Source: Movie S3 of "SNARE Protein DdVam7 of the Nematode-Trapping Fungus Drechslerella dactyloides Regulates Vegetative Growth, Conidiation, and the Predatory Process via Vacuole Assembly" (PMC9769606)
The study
Drechslerella dactyloides catches free-living nematodes with constricting rings, each made of two stalk cells and three ring cells. In the wild type, ring cells can inflate to about triple their size within seconds when a nematode enters the ring. The authors deleted DdVam7, the homologue of yeast Vam7, and compared the mutant with wild-type and complemented strains.

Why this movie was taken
It shows the deletion mutant ΔDdVam7 with live Caenorhabditis elegans; companion movies show the wild type and the complemented strain. Rings were induced by adding worms to cultures on water agar; the text cites these movies with observations 36 h after worms were added. Single panel, transmitted-light view of hyphae, rings and worms. No fluorescent marker is described, so the green and pink tints should not be read as labels. Scale bar 10 µm. No clock is printed and the frame interval is not stated.

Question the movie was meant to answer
What happens to the ring and to the nematode when a nematode encounters a ring of the mutant?

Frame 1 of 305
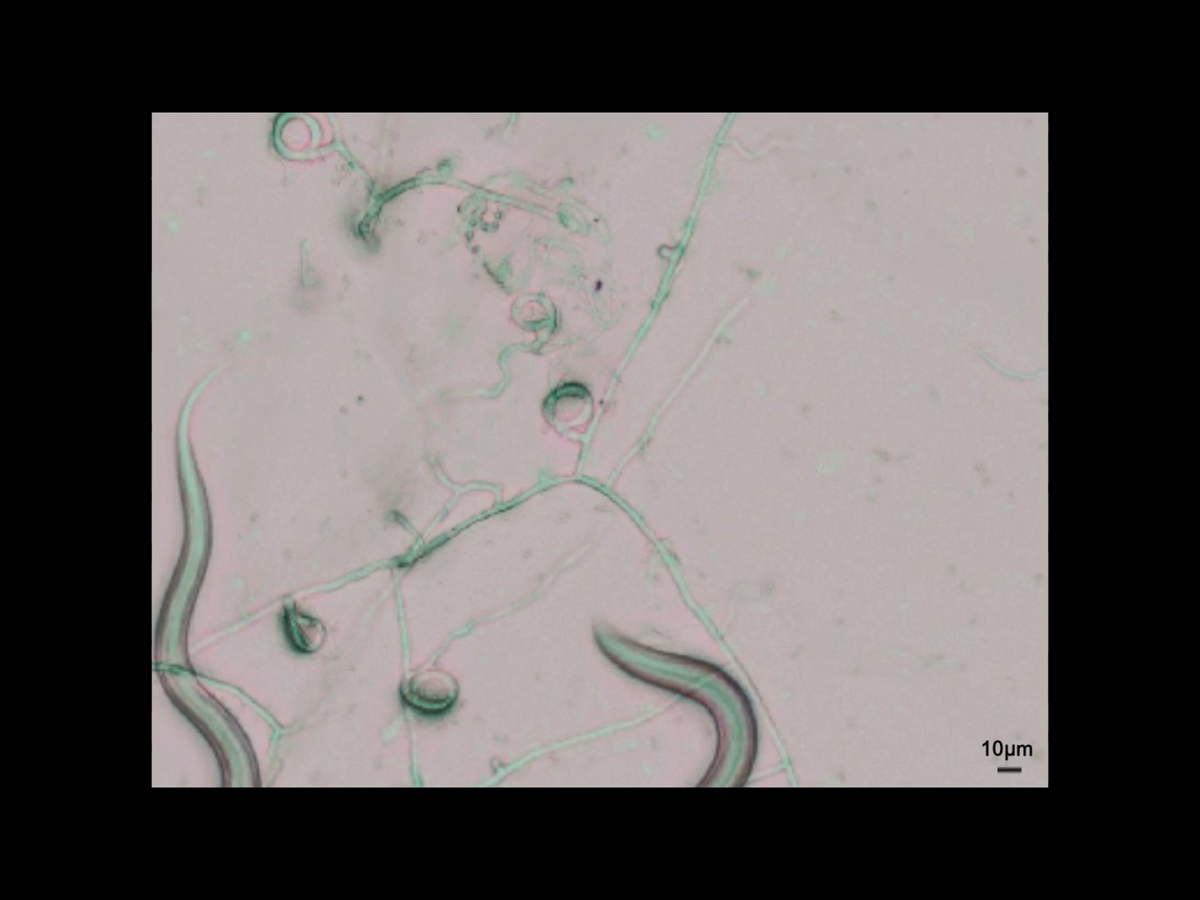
The ΔDdVam7 fungus has already built its traps: several rings stand on short stalks along the hyphae, and those seen face-on have thin ring cells around an open lumen, so they are uninflated. Deleting DdVam7 therefore has not abolished ring formation, and what remains to be tested is whether these rings can fire.

In constricting-ring fungi generally, a worm pushing into the lumen stimulates the three ring cells, which take up water and swell inward within seconds, gripping the body before hyphae invade and digest it. Such rapid swelling needs extra membrane as well as water, and membrane fusion probably helps supply or reorganise it. Yeast Vam7 is a SNARE that drives vacuole fusion, so loss of its homologue could plausibly leave ring cells unable to remodel their vacuoles and expand, though this view cannot resolve those compartments.

Two C. elegans lie among the hyphae, neither inside a ring. Their tapered ends could enter a lumen roughly 15 µm across, while the thicker midbody would fit tightly or not at all. The granular remains near the upper rings may be an old worm carcass, but its cause of death is unknown. The system is armed but untriggered.

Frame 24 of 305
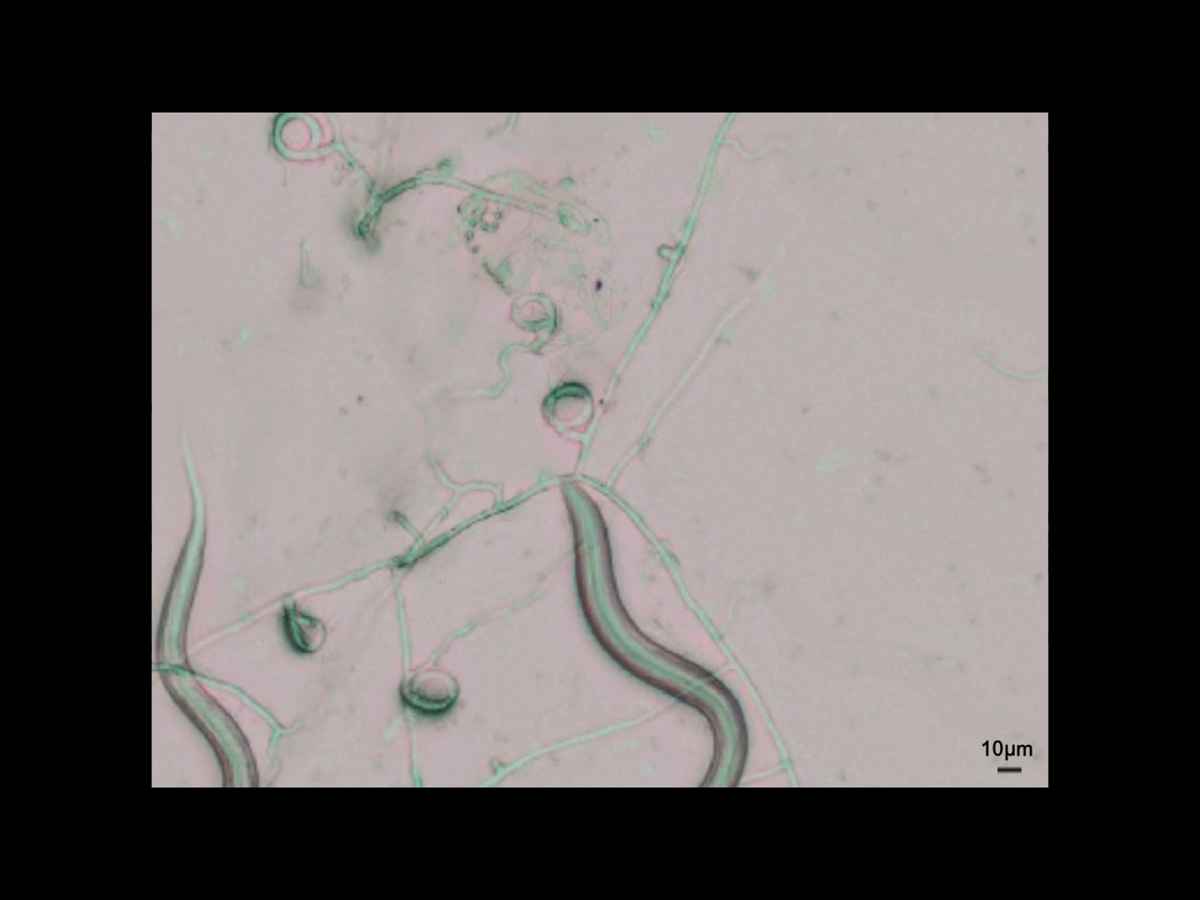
The second worm is crawling head first towards a mutant ring, so a real test of the trap may be near, but nothing has triggered it yet. Alternating contraction of dorsal and ventral body-wall muscle drives the body wave that pushes the worm forward. Its blunt head swings round and advances until it meets the hypha at the base of a ring's stalk, roughly 30 µm short of that ring's lumen. Some nematode-trapping fungi lure worms with odours, but ordinary exploratory crawling explains this path just as well.

The other worm is leaving: its finely pointed end, evidently the tail, trails back along the body's own curved track. The hypha crossing that worm does not hold it, so both animals still move freely.

All the rings keep thin cells and open lumens. This says nothing yet about DdVam7, because the worm has reached only a hypha, whereas constricting rings normally fire when the ring cells themselves are stimulated.

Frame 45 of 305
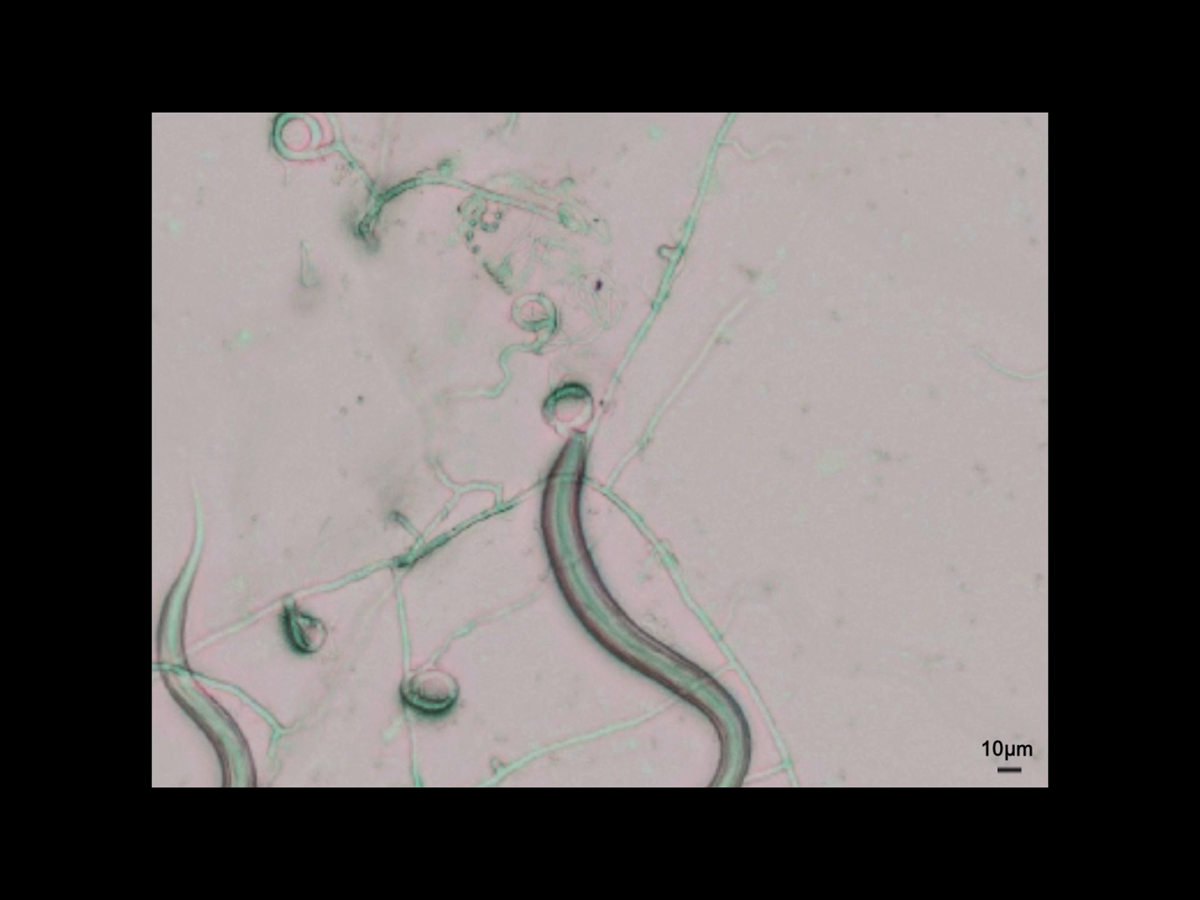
The worm has crossed the hypha and brought its head up to the outside of the mutant ring, but it has not entered the lumen. Its body wave carries the head forward by about 20 µm, and the neck bends so that the snout turns toward the stalk and rests at the ring's base. The hypha crosses the worm's neck without stopping it, so at this point it is neither a barrier nor an adhesive trap. The head and ring overlap in projection, so firm contact is likely but not certain.

The ring cells stay thin around an open lumen. This is still not evidence of a DdVam7 defect: in other constricting-ring fungi the effective stimulus is mainly pressure or rubbing on the inner face of the ring, so a wild-type ring might also ignore a touch on its stalk or outer wall.

The other worm's tail keeps sliding away along its track, which confirms that it is free.

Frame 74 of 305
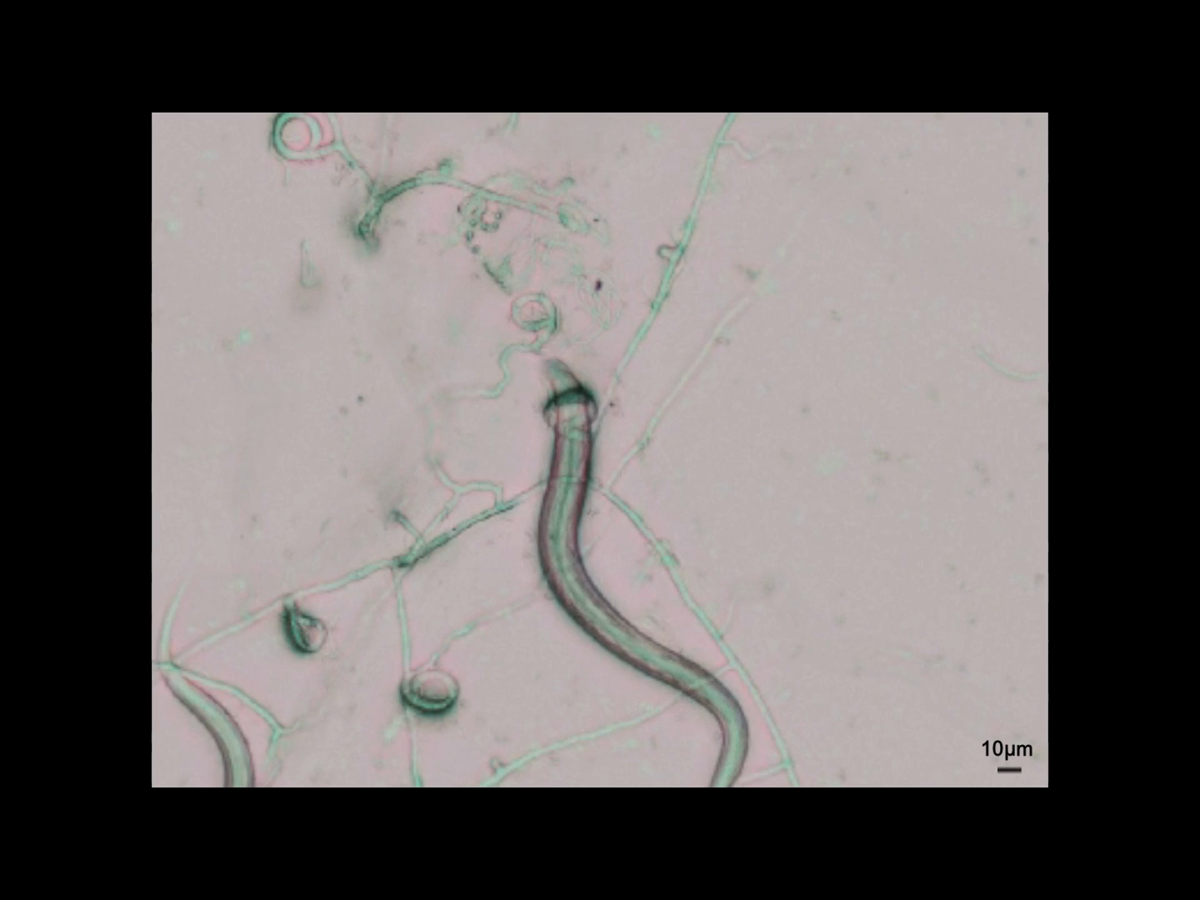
The worm has now given the mutant ring what looks like the right stimulus: its head has pushed into the lumen and out the far side, yet the ring cells have not inflated. The snout probes the opening, then the body wave drives it forward until roughly 15 µm of head projects past the far rim. The neck behind it spans most of the lumen, so it probably presses on the inner faces of the ring cells. The projecting head drifts in and out of focus, which fits a worm threading a tilted ring, although sliding above or beneath it is not fully excluded.

The ring keeps its outer width of about 20 µm, and the neck shows no pinch. Its dark far arc was already there before entry, so it does not signal swelling. This is the first hint of a firing defect, but wild-type rings can also pause: in the companion wild-type movie a worm already threads the ring at the start, and the ring fires only after about half the clip. Without a frame interval a delay cannot be separated from failure. If DdVam7 loss is responsible, either sensing or membrane remodelling could be at fault.

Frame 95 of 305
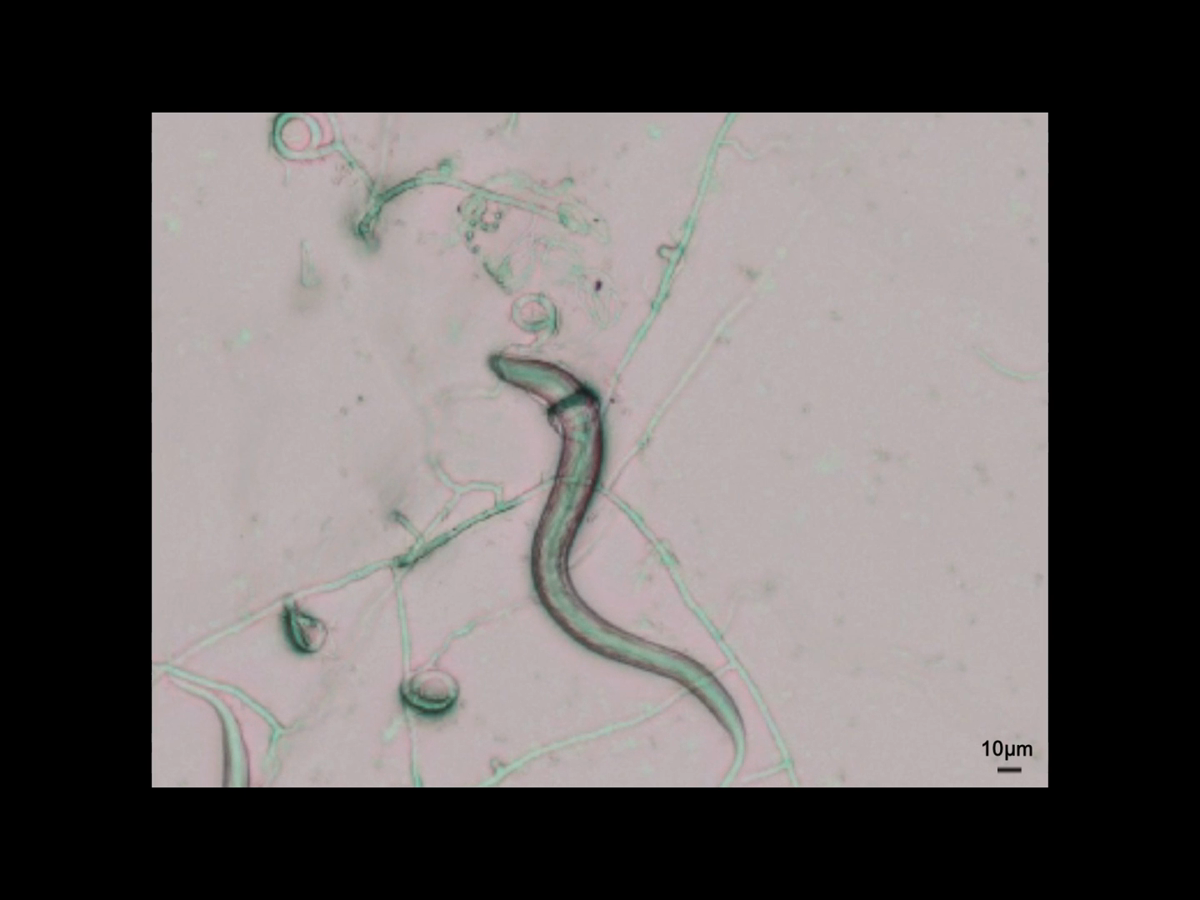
The worm is driving itself deeper into the mutant ring, and the ring cells still have not inflated. The emerged head lengthens to roughly 35 µm and curls to one side, while the tapering tail comes into view behind, so the whole body has advanced. The ring tilts with the turning neck, and the head is now sharp beyond it, which makes true threading much more likely than the worm sliding over or under.

The thickening neck now fills most of the lumen, so its pressure on the inner faces of the ring cells has probably risen. Yet the ring remains a narrow band with no clear pinch in the neck. Repeated, stronger stimulation without swelling strengthens the case for a firing defect, although the elapsed time is still unknown.

Most of the advance comes early; afterwards the head mainly swings. The worm may be wedging passively in a fixed-size ring, or simply pausing to explore. Its continued bending shows working muscle.

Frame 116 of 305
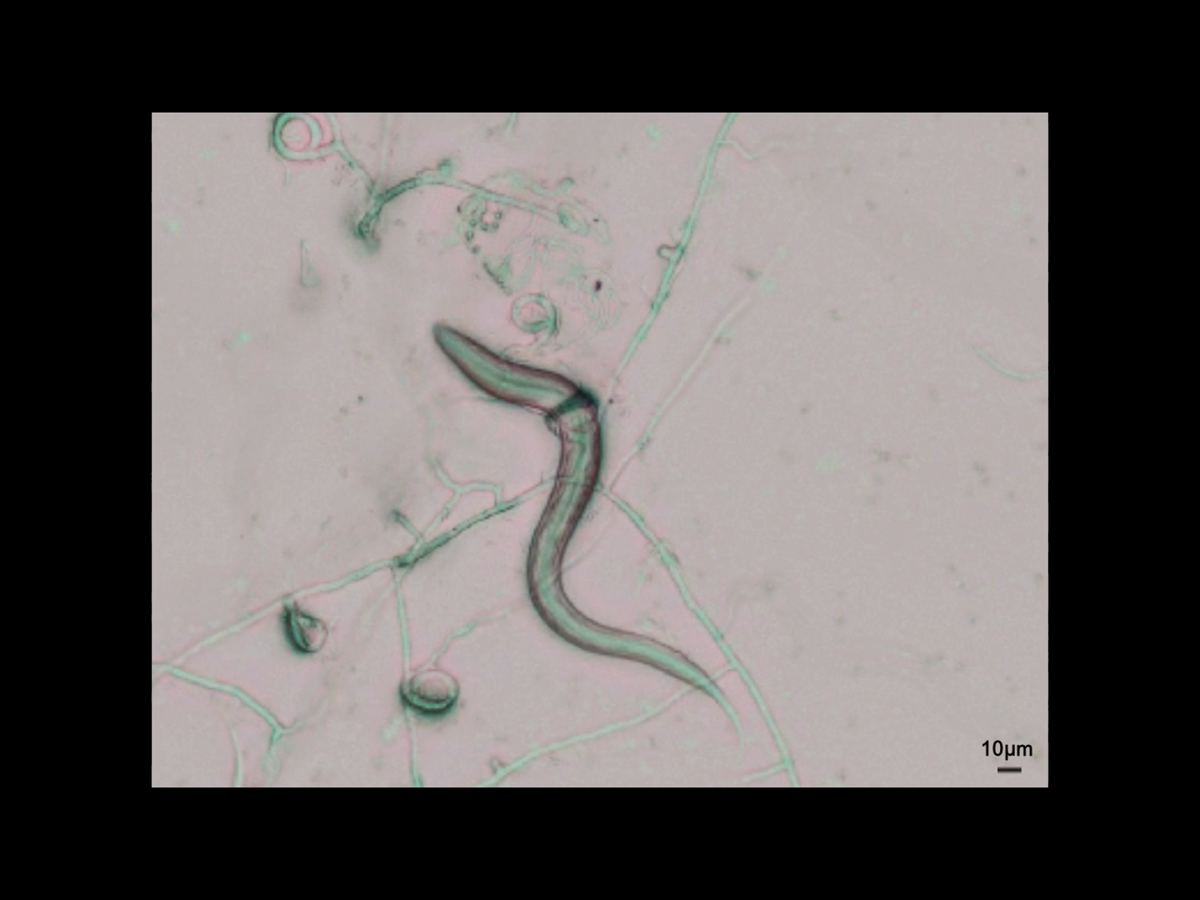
The worm is still sliding forward through the mutant ring, so the ring has not gripped it. The body beyond the ring lengthens from about 35 to 65 µm while the ring stays almost in place and the tail draws forward behind, so this is real passage rather than stretching. Progress is uneven: the head first bends aside, then surges ahead, and forward motion nearly stops by the end, although the snout still swings. The wedging suggested earlier was therefore not complete.

The ring remains a narrow collar, and its changing outline fits tilting rather than swelling. Body thickness is similar on either side, but the body kinks at the collar and its wall looks wrinkled just behind. A snug, fixed-size ring rubbing on the cuticle would probably do this, which is the stimulus that normally fires such traps. Continued non-inflation strengthens the case for a firing defect, without showing whether sensing, water uptake or membrane supply fails.

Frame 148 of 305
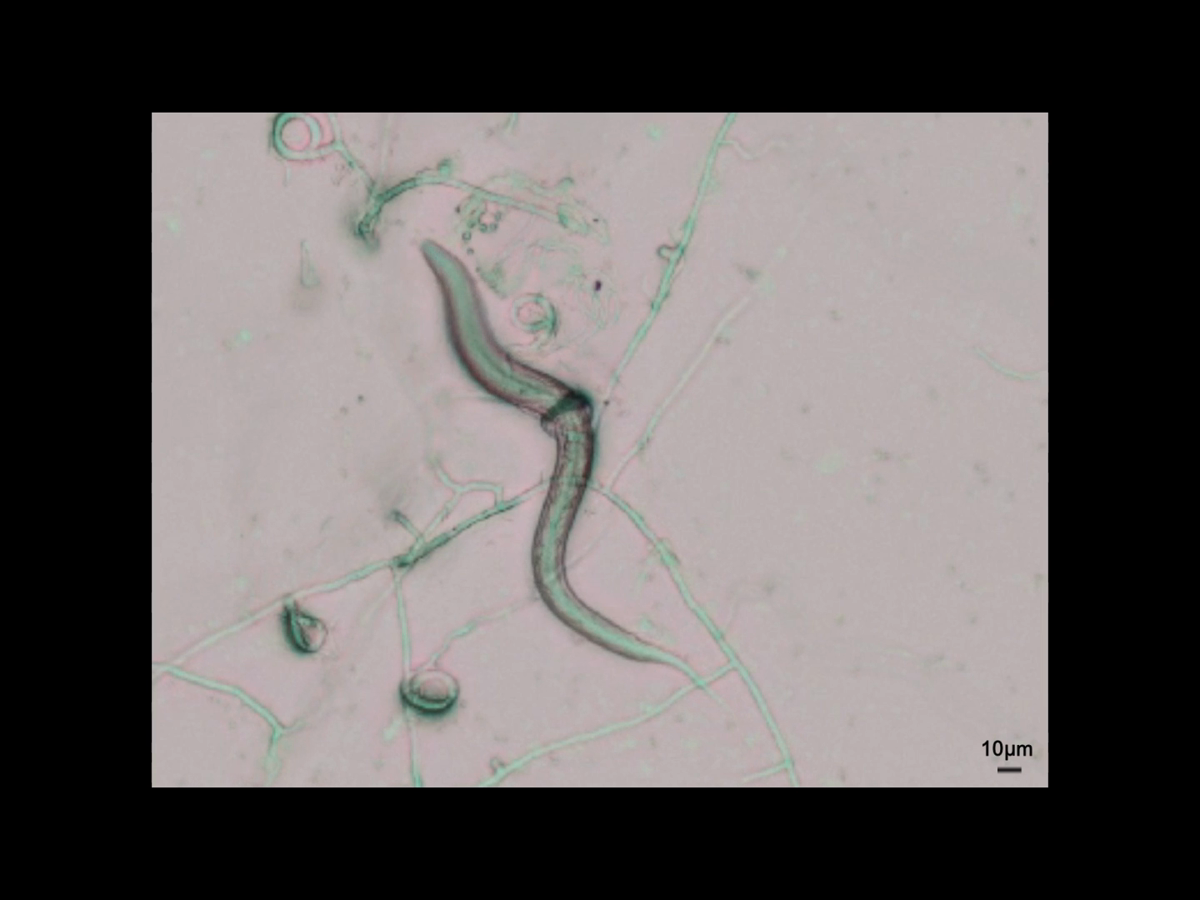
The worm is still working its way through the mutant ring, and even with the thick forward part of the body having passed through the lumen the ring cells have not inflated. The part beyond the ring grows from about 65 to 90 µm while the part behind shortens by a similar amount and the tail is drawn forward, so body length is conserved and the worm is slipping through rather than stretching. At roughly 260–270 µm long it is probably a young larva, now more than a third through.

The head first bends without much gain, then pushes forward quickly, and the advance slows again while the head keeps swinging. The ring stays a narrow collar. The body still kinks there, and wrinkles just behind now extend further back, which suggests the soft cuticle is buckling as body-wall muscle pushes against a snug ring. Friction, rather than active constriction, could then explain the slow, stepwise progress. It also makes insufficient contact a less likely reason for the failure to fire.

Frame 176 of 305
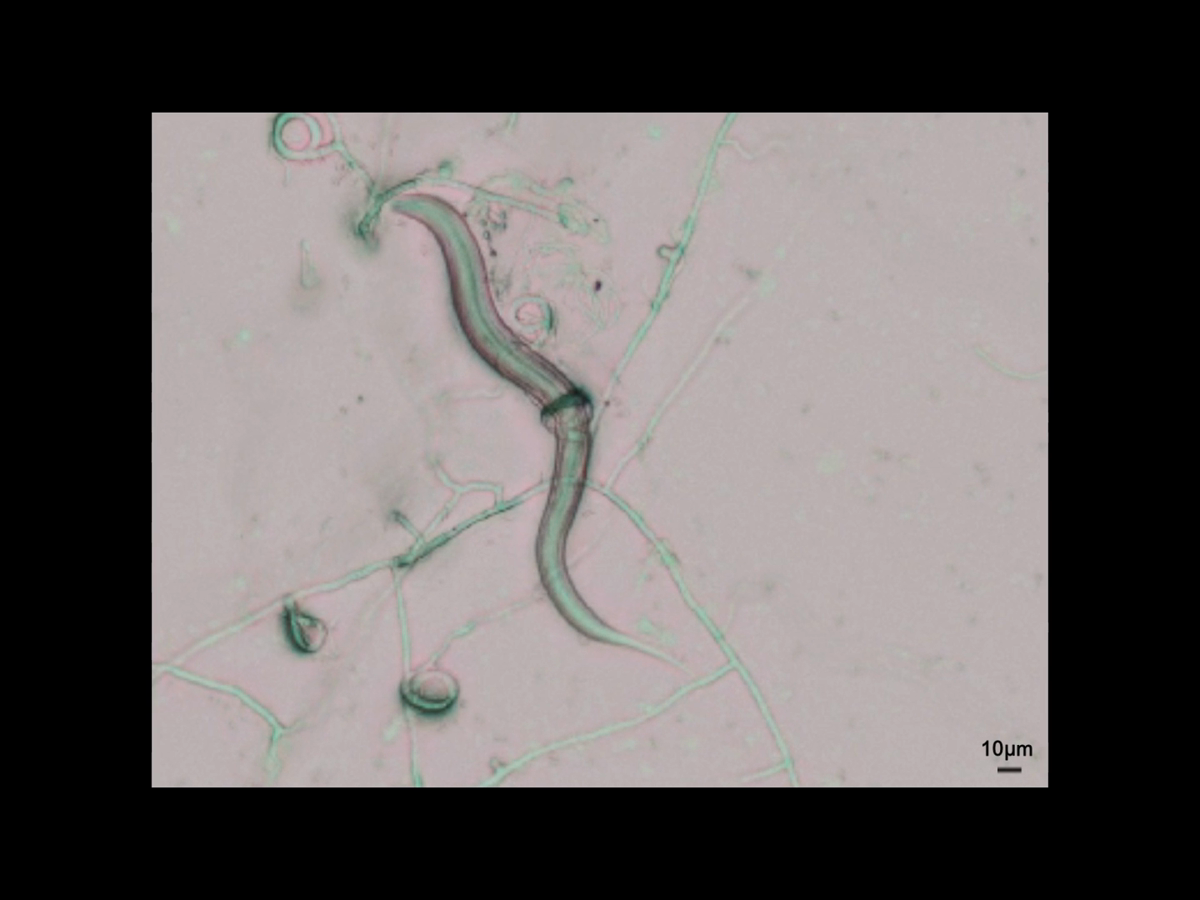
The worm keeps threading the mutant ring, and its midbody is now nearing the lumen, yet the ring cells still have not inflated. The part beyond the ring grows by 25–30 µm to about 120 µm while the tail is drawn forward by a similar amount, so nearly half the animal has passed. The head first straightens, then the whole body surges, and forward progress slows again as the head bends aside beneath the hypha ahead, so the advance follows the head's own movements.

The ring stays a narrow collar about 20 µm across, with no lasting pinch in the emerged body. The wall just beyond the collar now looks creased, while some of the wrinkling behind has eased, probably as that cuticle is pulled through. The body entering the ring measures about 16 µm across, against about 20 µm for the stretch that came shortly after the head, so the tightest contact has probably already passed without firing the trap. Too weak a stimulus is therefore less plausible. Non-inflation still cannot separate failed sensing from failed vacuole or membrane remodelling. The tapering rear should slip through more easily.

